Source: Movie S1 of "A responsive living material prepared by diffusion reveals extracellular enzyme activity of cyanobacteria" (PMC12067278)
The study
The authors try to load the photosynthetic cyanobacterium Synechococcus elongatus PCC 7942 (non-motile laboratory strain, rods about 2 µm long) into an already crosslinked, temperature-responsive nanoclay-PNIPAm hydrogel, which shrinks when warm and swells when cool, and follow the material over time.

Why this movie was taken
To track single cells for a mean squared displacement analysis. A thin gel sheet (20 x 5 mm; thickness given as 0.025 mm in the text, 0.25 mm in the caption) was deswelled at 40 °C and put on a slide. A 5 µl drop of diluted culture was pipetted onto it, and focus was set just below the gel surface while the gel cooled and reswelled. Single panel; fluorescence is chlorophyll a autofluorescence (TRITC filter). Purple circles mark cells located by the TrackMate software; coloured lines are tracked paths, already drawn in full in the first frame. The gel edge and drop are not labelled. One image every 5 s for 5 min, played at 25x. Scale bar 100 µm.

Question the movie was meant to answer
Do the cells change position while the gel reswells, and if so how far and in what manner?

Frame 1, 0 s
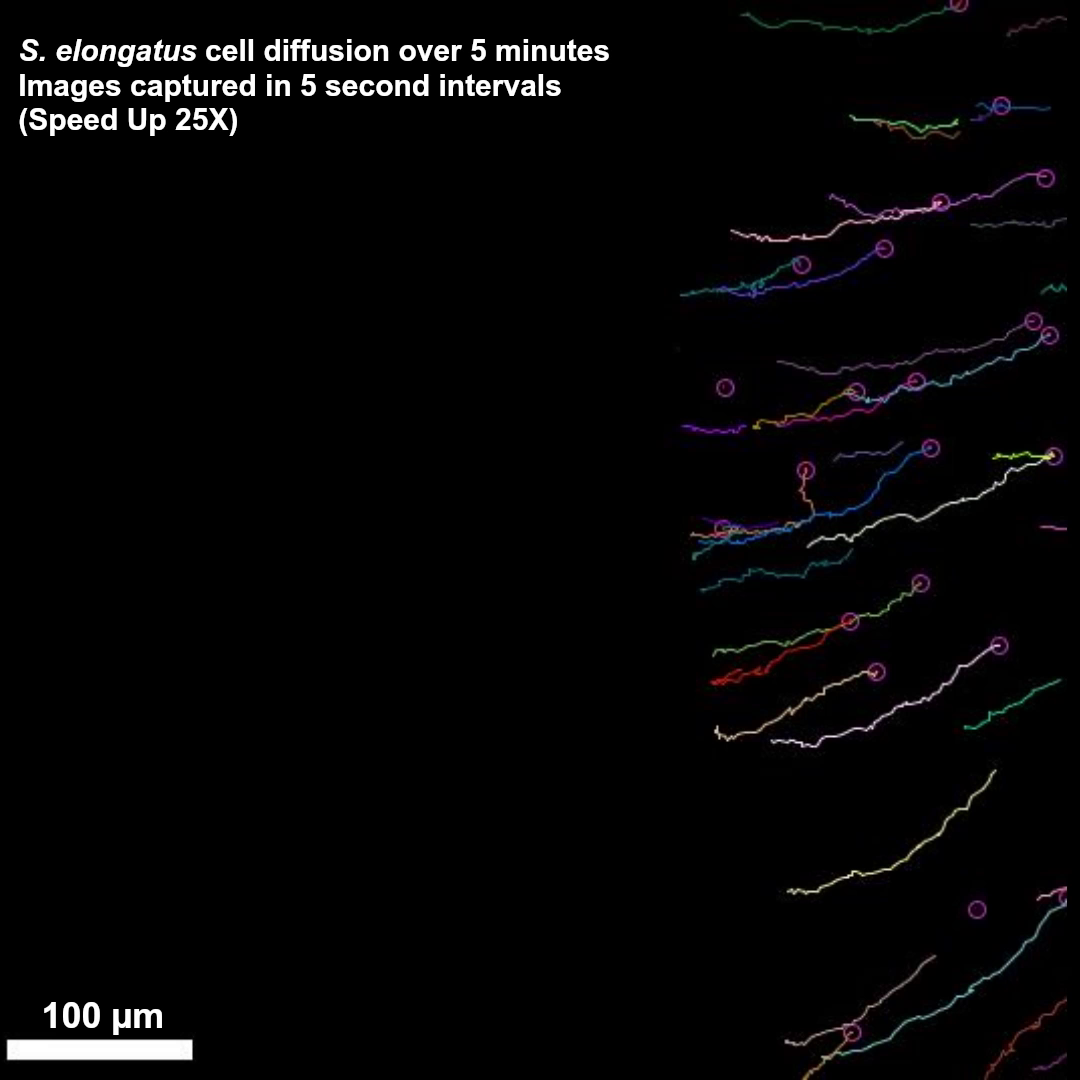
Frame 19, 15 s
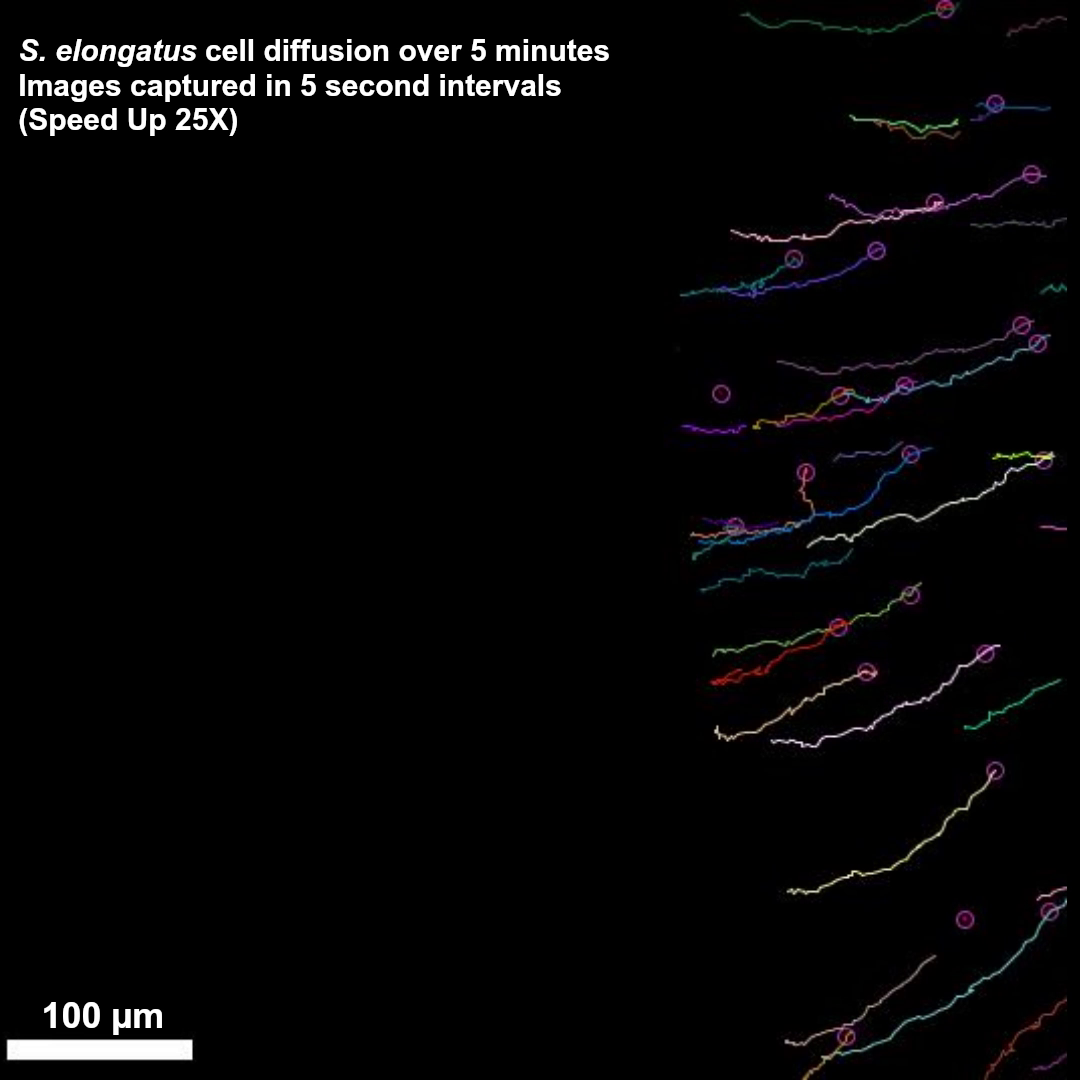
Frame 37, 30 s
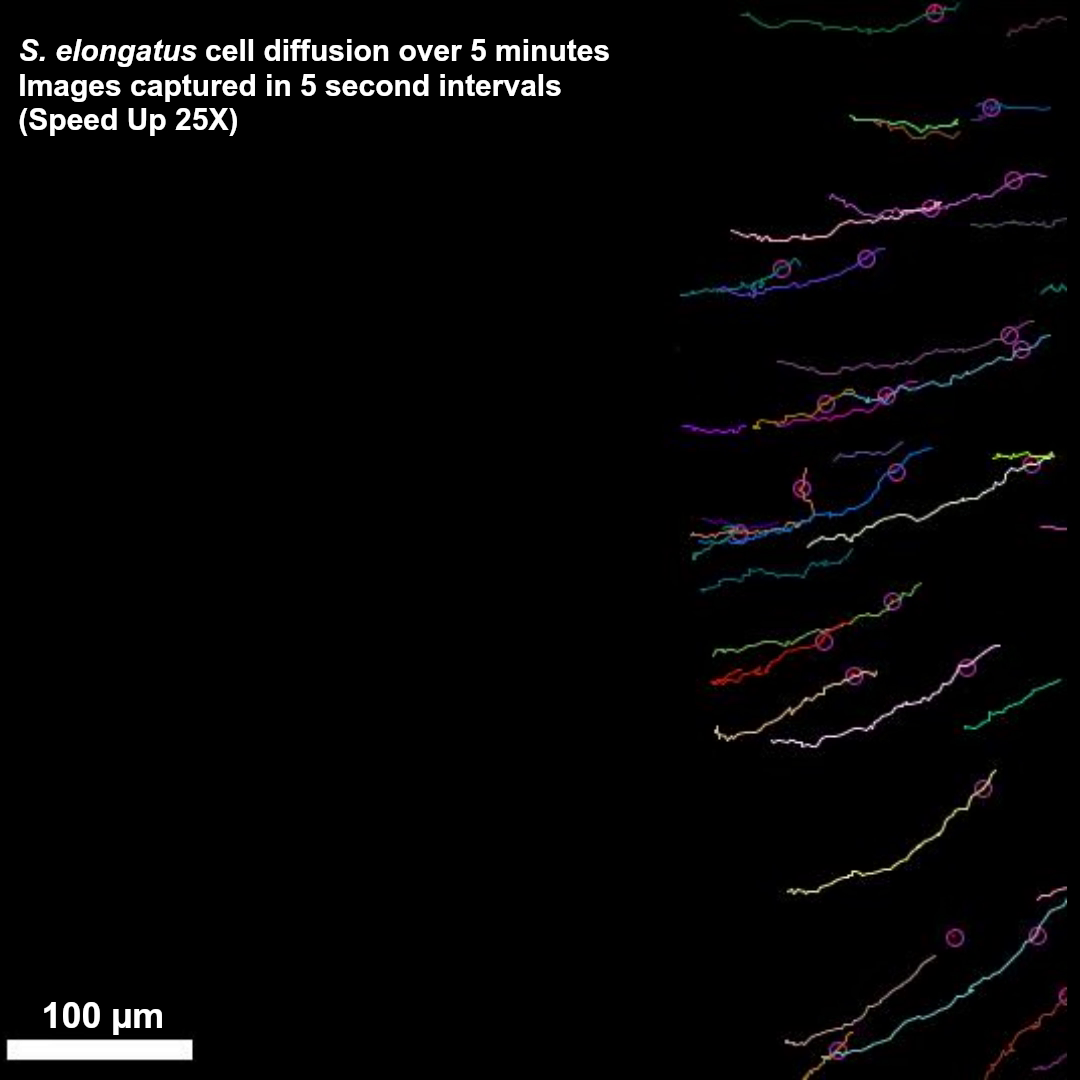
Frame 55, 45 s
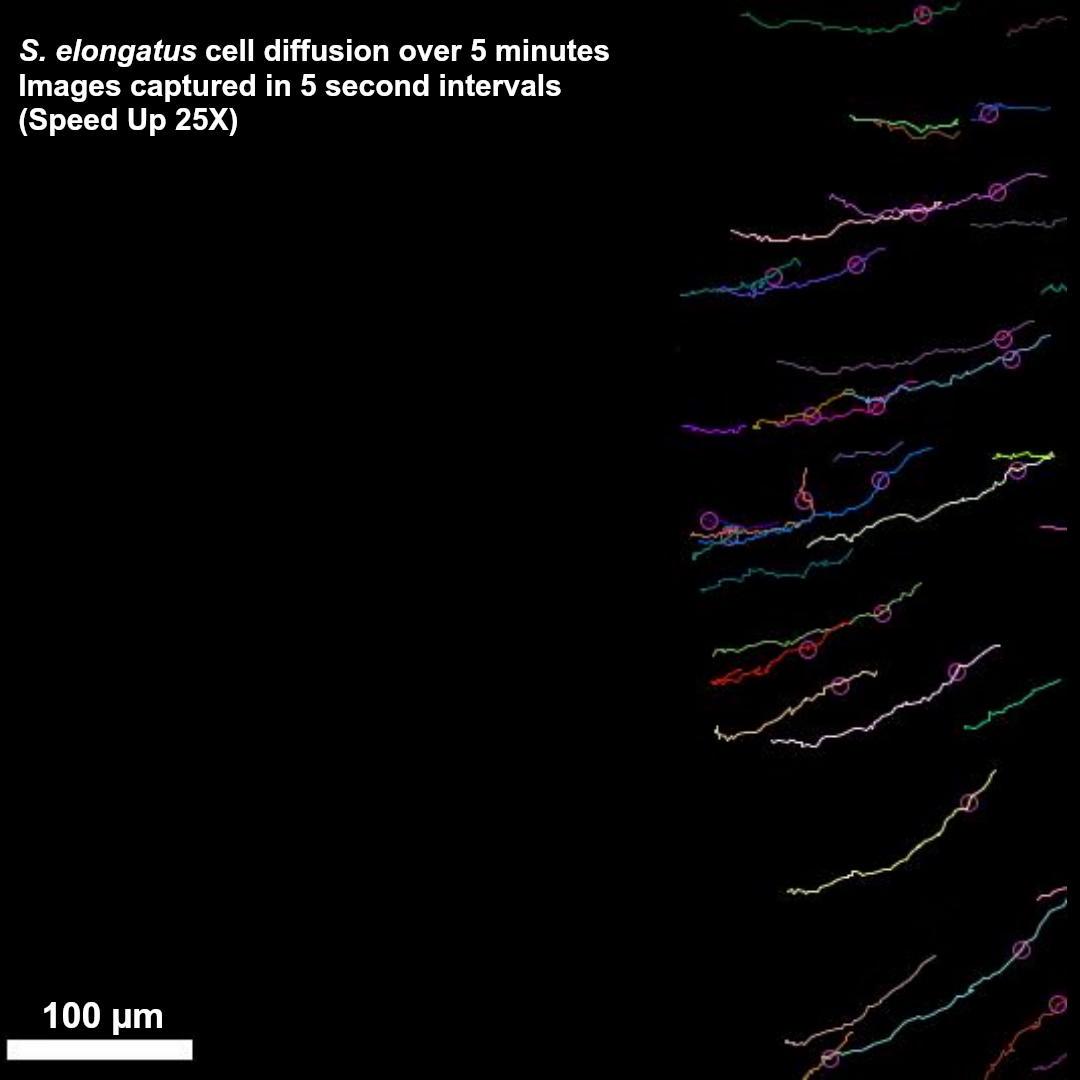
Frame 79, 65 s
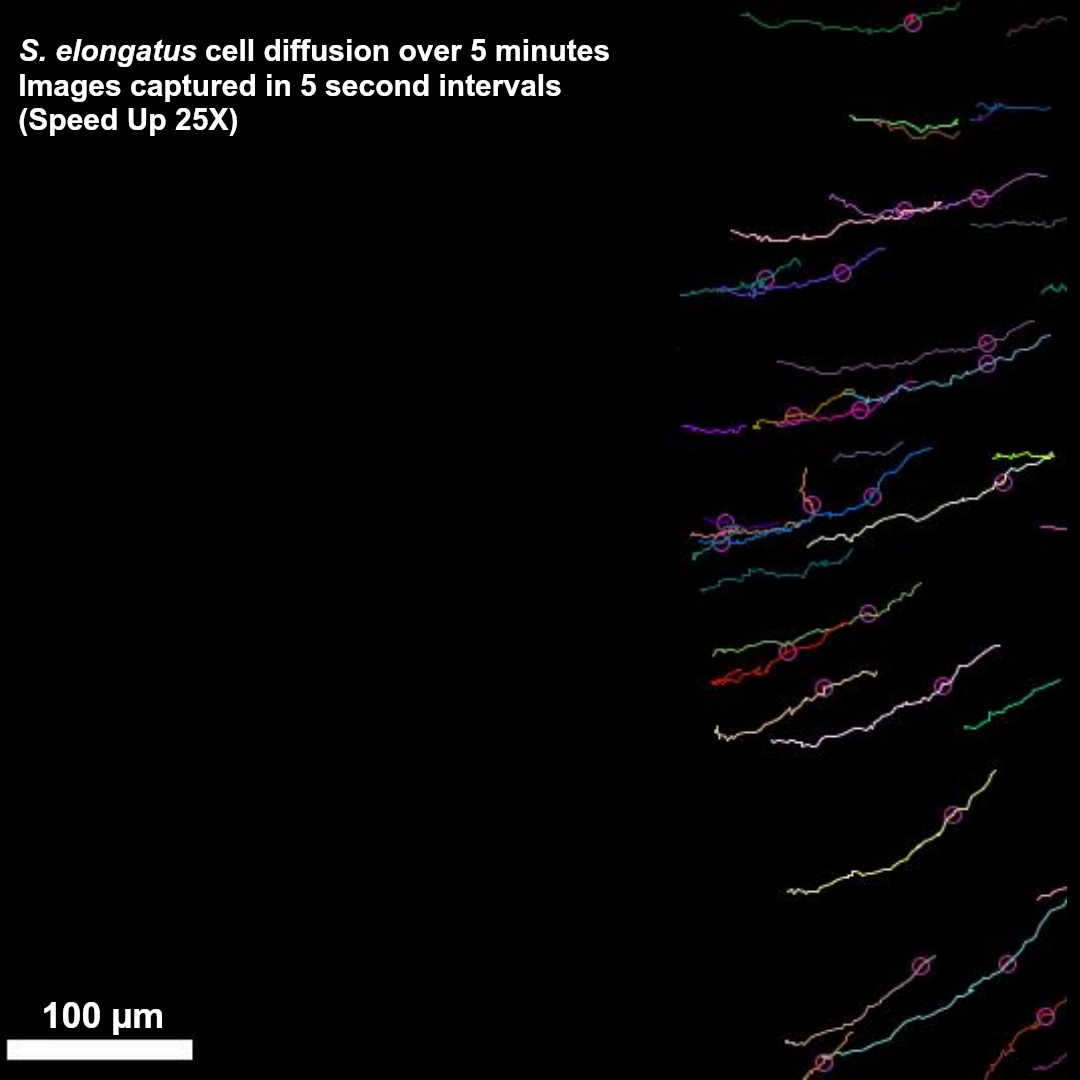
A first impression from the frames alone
The current fans out along the border: late in the movie upper cells veer one way and lower cells the other, so the averaged 'turn' hides a diverging flow. Seen: in the first minute nearly all cells share one along-border component, strongest in the lower field. After about 230 s, at least five separate drifters in the upper field (top track, upper pair, the two long tracks beneath them, and the outer of the two long parallel tracks) reverse that component and veer upward, by roughly 3-9 µm each by eye. Several middle and lower drifters keep veering slightly downward, though one lower track veers slightly up. The fixed pair at the outer edge does not move meanwhile, so this is not stage drift. Inference: a spreading flow toward a convex edge may be present throughout, with a uniform along-border component on top that fades. The notes' near-zero mean late along-border speed would then be cancellation in part. The roughly convex line of the outermost cells fits radial spreading toward a drop or gel edge.

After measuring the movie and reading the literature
Upper cells near border reverse their sideways drift
In one movie of cyanobacteria carried toward a border under a drop on a gel, a shared sideways drift fades over five minutes, and by the end all ten upper cells near the border have turned the other way, while lower cells near the border show no clear direction.

The strain is non-motile, so the cells' paths chiefly report the liquid around them. I re-tracked the circled cells over 61 acquisitions.

The first half of the observation holds: in 230-300 s all 10 of 10 upper tracks near the border move up (+4.1±0.7 µm/min), and all ten had drifted down before. The second half does not hold as stated. Lower tracks near the border go down in only 7 of 12 cases, mean -1.3±1.0; the lower field's downward average comes largely from cells further in. Upper cells further from the border also still go down (4 of 5). The picture is therefore a reversal of upper cells near the border, not a clean split into opposite halves. The fixed pair moves about 1-1.6 µm, which rules out stage drift. A single cell's Brownian scatter is about 4 µm over the window, so only the ensemble counts; the late gradient beats a Brownian null at the measured diffusivity (p=0.002), but not at 0.3 µm2/s (p=0.05).

The proposed test mostly came out for the reader. Across 41 tracks, along-border speed depends on position, 2.15 [1.47, 2.90] µm/min per 100 µm, in 5 of 5 one-minute windows and with any track left out. No trend in the gradient is significant, although the minute values fall from 3.25 to 1.55. The common part decays from -15 to about zero, and the same trend occurs in 22 of 22 tracks long enough to test. The late zero mean is thus partly cancellation.

Cause is untested. Flow fanning toward a drop edge, with a fading cross-stream, is the simplest reading; the implied radius of about 1 mm is plausible but inferred. Against it: the border cannot be told from a straight line, so convexity gives no support, and there is extra shear with distance from the border, which a radial fan plus uniform stream lacks. A steady curved flow, or recirculation, may contribute. Swelling that carries the cells along fits poorly.

The source paper treats the motion as diffusion but draws three differing direction arrows in Fig. 3D, so part of the pattern is on the page; the decay and late reversal are not described in the passages read. Outward flow to a drop edge is well known, and non-radial flow near an edge has precedents. What is left is a modest detail from one field of one movie, without repeat or control. Filming several points around a labelled drop, on reswelling and on already swollen gel, would decide.

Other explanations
(1) Brownian scatter. For: explains single veers and most of the late spread (4.28 against 3.74 expected). Against: 10 of 10 same sign, and the gradient in 5 of 5 windows. About 5% as the whole explanation.
(2) Stage drift or focus: fixed pair moves about 1-1.6 µm; about 2%.
(3) A steady curved or shearing flow that cells move through. For: distance-from-border term, and far upper cells still going down (4 of 5). Against: cells at x>500 µm themselves slow from -16 to -3.5 µm/min, and time stays significant in the joint model. About 15% alone.
(4) Gel swelling carrying cells. Against: no matching stretch toward the border (-0.8 [-3.6, 1.8] per 100 µm, though this CI just fails to exclude small values of either sign) and the held pair stays put. About 8%; uneven swelling not excluded.
(5) Recirculating or Marangoni flow supplying the along-border stream: fits the shear, untestable in one focal plane; about 15% as contributor.
(6) Track identity swaps: dropping swap-prone tracks 7, 8, 10, 27, 28, 29 leaves 2.01 per 100 µm; under 3%.

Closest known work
PMC9682619 (opened by keyword), nearest: review of evaporation-driven flow in sessile drops; radially outward capillary flow carries particles to the contact line. Same: outward transport to an edge. Left as new: a fading along-border stream and reversal near the border, in one movie of cells on a reswelling gel.
PMC6289994 (opened by keyword): particle tracking and PIV in drying drops; outward flow, particles motionless at the edge, inward Marangoni flow fading with time. Same: a transient flow component; differs: sugar drops, different direction.
PMC6494804 (opened by keyword): jet-like vortices near the contact line of drying nanoparticle drops, opposing the bulk outward flow and growing along the line; precedent for non-radial motion near an edge. Differs: a Marangoni instability, not a smooth fading stream.
PMC8776847 (not opened, abstract only): drop imbibition on porous fabric.
PMC12067278: source, opened.

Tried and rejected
Border curvature: first fits (R 389-1447 µm) were unstable and included points off the border; after cleaning, R is about 2.1 mm with a CI including a straight line. The tangential speeds and predicted u/R in a check rest on the bad fit and are discarded. Removing tracks 28, 29, 35: 2.19 [1.58, 2.94]; moving cells only: 2.29; x<480 µm: lower, 1.46 [0.78, 2.55]. Near-border upper/lower split at y=300: p=0.04-0.09, weaker than at y=240. 'Lower cells veer the other way' as a claim about near-border cells: rejected (7 of 12).

